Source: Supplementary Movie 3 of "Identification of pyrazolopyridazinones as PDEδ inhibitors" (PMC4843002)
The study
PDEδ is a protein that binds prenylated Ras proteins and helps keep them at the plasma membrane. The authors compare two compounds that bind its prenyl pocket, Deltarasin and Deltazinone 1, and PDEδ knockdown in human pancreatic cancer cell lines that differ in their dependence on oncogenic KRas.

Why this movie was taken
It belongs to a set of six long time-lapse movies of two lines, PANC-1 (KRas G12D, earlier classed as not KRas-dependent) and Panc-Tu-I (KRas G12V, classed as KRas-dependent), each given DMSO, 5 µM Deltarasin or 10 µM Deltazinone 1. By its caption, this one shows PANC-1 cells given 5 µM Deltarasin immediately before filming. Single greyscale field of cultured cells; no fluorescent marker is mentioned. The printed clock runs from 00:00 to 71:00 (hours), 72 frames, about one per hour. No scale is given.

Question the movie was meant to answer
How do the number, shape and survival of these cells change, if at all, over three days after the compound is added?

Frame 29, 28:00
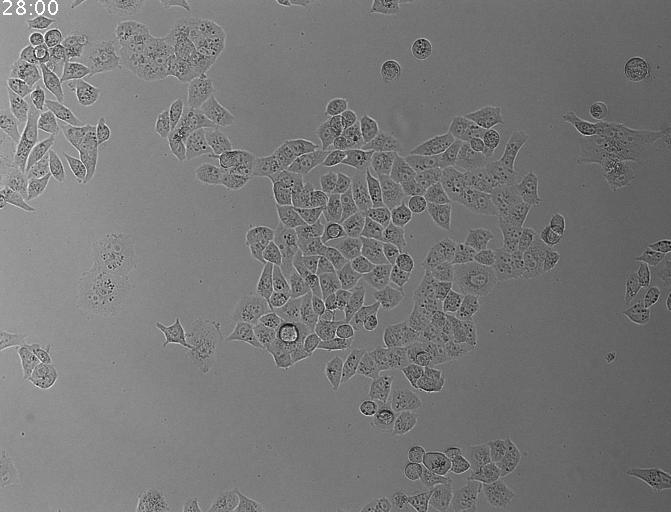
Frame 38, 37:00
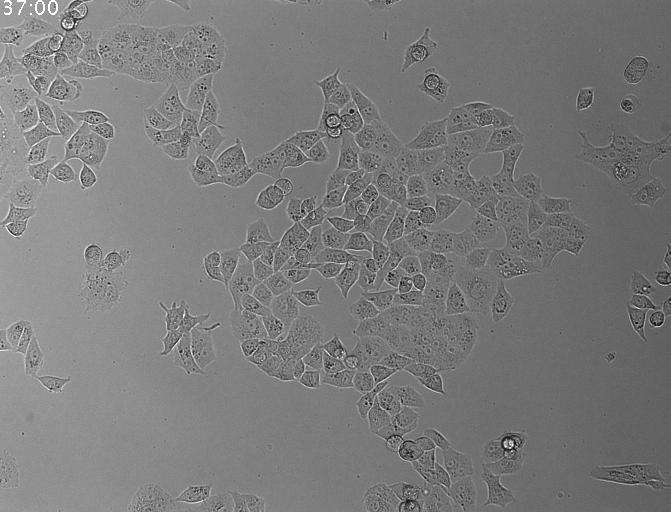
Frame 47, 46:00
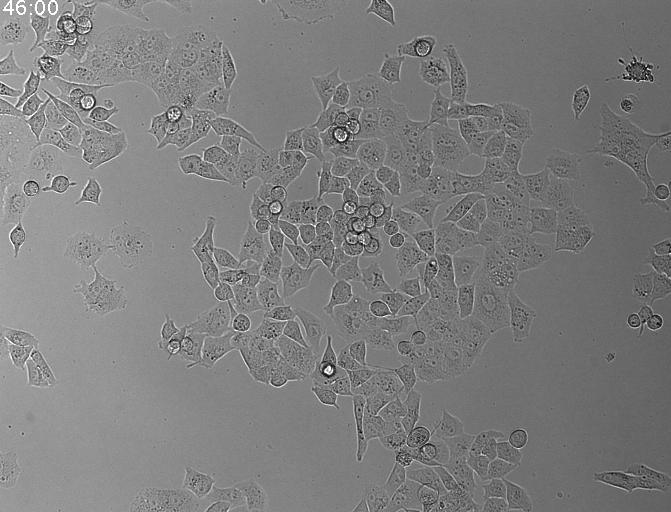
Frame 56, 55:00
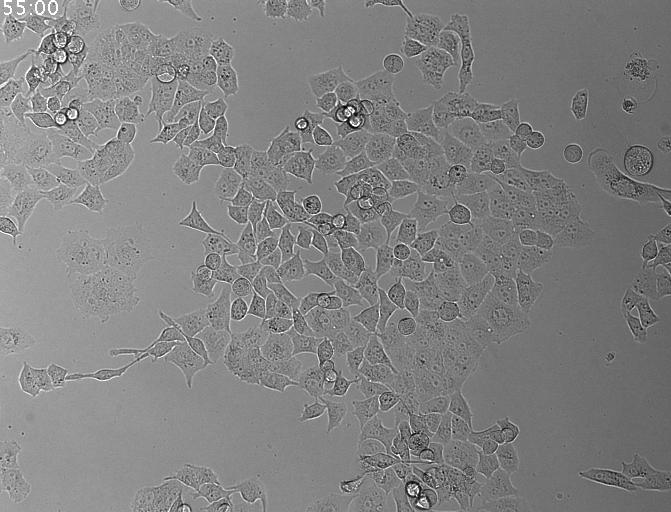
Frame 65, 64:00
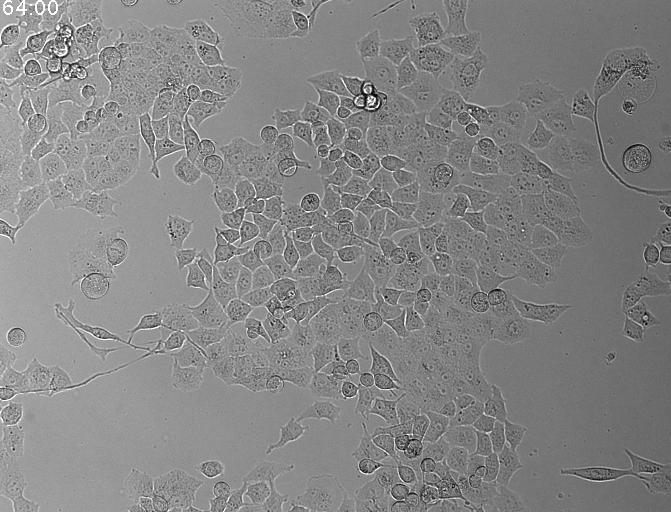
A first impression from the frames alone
Two giant cells each stay round for most of a day, then collapse within one frame into the same dark, spiky remnant. Seen: the first cell is round from about 22:00, becomes two-lobed at 39:00-43:00 without separating, and is a spiky remnant by 46:00. The second rounds by 54:00, is whole at 70:00 and is a spiky remnant at 71:00. Both ends take no more than an hour and leave persistent, dark bodies, unlike the blebbing death at 06:00. Inference: polyploid cells may stall in mitosis, attempt cytokinesis and die by a shared route. The second seemed to hold more than one nucleus while spread. The DMSO field also has a long-rounded cell, so the drug need not be involved.

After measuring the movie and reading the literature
Isolated rounded cancer cells die hours later
Two isolated pancreatic cancer cells, one of them very large, rounded up and 17 to 24 hours later shrivelled into a dark spiky body within an hour; the one filmed further became a pale swollen ghost, as did two smaller cells in another movie.

What is missing comes first: there is no chromatin, caspase or permeability signal, and my automatic census of rounding time against size failed. Mitotic arrest, polyploidy and apoptosis are therefore inferences.

What is seen: cell 1 rounds between f22 and f23, becomes two-lobed, recovers one body and is dark and spiky at f47. Cell 2 rounds at f54-55 and is spiky at f72. Both (2 of 2) collapse within one frame, about 24 h and 17 h after rounding, with unchanged neighbours and a clear jump in local darkness.

Two parts of the first description fail. The spiky body is not persistent: cell 1 is a pale ghost one frame later, and cell 2's fate is not filmed. The lasting dark body beside it belongs to a third, smaller cell. And only cell 2 is very large (30-32 px when round); cell 1 is 22-23 px.

The same sequence occurs in two touching Deltazinone cells of 20-21 px, round about 16-17 h. Collapse then ghost is thus seen in 3 of 3 cells that could be followed, though all were chosen for dying this way. A DMSO cell shows a similar ending after a shorter round phase.

Several findings go against a shared size-linked route. In one DMSO area, 4 of 4 followed round cells, one of 27 px, were two cells in the next frame. Another DMSO cell stayed round about 11 h without collapse. In the main movie, a cell round for f1-9 broke into bright blebs instead, and a third large cell was still round at the end. All four sequence-matching cells were isolated, so loss of spreading or attachment is as good a cause as stalled mitosis.

I read the ending as apoptotic contraction followed by secondary necrosis, from shape only. The cause of the long round state is unknown.

The paper does not report these cells. It states that PANC-1 cells do not die in these movies, a population statement; its own viability plot shows PANC-1 sensitivity at nearby doses. The nearest known work is death or slippage after long drug-imposed mitotic arrest (PMC3006339); ploidy-linked arrest is known under antimitotics, while untreated tetraploids divide at normal speed (PMC10257419). What is left as new is a few similar-looking cells without an antimitotic. H2B and caspase reporters at 5-minute intervals would decide.

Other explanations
1. Polyploid cells stall and die in mitosis (first reader). For: cell 2 is large with several nucleus-like outlines; a third large cell stays round at least 7 h. Against: 2 of 4 cells with the long-round, dark-collapse sequence are 20-21 px and cell 1 only 22-23 px; large DMSO cells divide at once. About 30% for cell 2, 20% for both.
2. Anoikis-like rounding of isolated cells, then apoptosis. For: all 4 lie outside islands. Against: isolated cells are easiest to see and to detect; many isolated spread cells survive; the f1-9 cell sat among neighbours. About 30%.
3. Deltarasin acting on giant cells. For: both named cells are under Deltarasin. Against: same ending in Deltazinone and, weakly, DMSO. Single fields. About 10%.
4. Primary lytic necrosis. For: ballooned ghost. Against: dark contracted body first. About 15-20%.
5. Focus, splice or compression artefact: neighbours unchanged, ghost followed 24 h. Under 2%.

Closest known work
NEAREST, opened: PMC3006339, single-cell phase-contrast of cells held in mitosis by a kinesin-5 inhibitor; fate is death or slippage, mean arrest 12-30 h by line when death is blocked. Same: long round state of similar length with death as one fate. Differs: antimitotic drug, mitosis established, other lines. Left as new: only that a few PANC-1 cells without an antimitotic look similar, with mitosis unproven.
PMC10257419 (opened): tetraploid HAP1 cells arrest longer and die under CENP-E inhibition or paclitaxel, but divide in 30 min (diploids 34) in DMSO. This supports a ploidy link only with a drug.
PMC4490561 (opened): sudden beaded protrusions on late apoptotic monocytes, not found in the neuronal and epithelial lines tested; our frames cannot resolve that structure.
PMC9957731 (opened): giant cancer cells forming by endomitosis; no matching death in the passages read.
Abstracts only: PMC12401683 and PMC10657445 (secondary necrosis and NINJ1); PMC5833846 (Deltarasin apoptosis in lung cancer cells).

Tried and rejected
Dark-clump detector: recovers both known collapses and found the two movie 5 cases, but is swamped in Panc-Tu-I movies. Hough tracking gave no output; FFT ring detector unspecific, 239-1261 hits in the sampled frames; local-contrast segmentation merged cells. So no rate and no rounding-time-versus-size plot. Circle fits failed for three cells (16, 14 and 14 px, plainly too small for the dividing cell at main f60, Deltazinone cell B at f30 and the early cell at f3) and were not used. Another large main-movie cell may stay round about f14-31 and respread undivided, which would be a non-death outcome; identity between frames is uncertain.

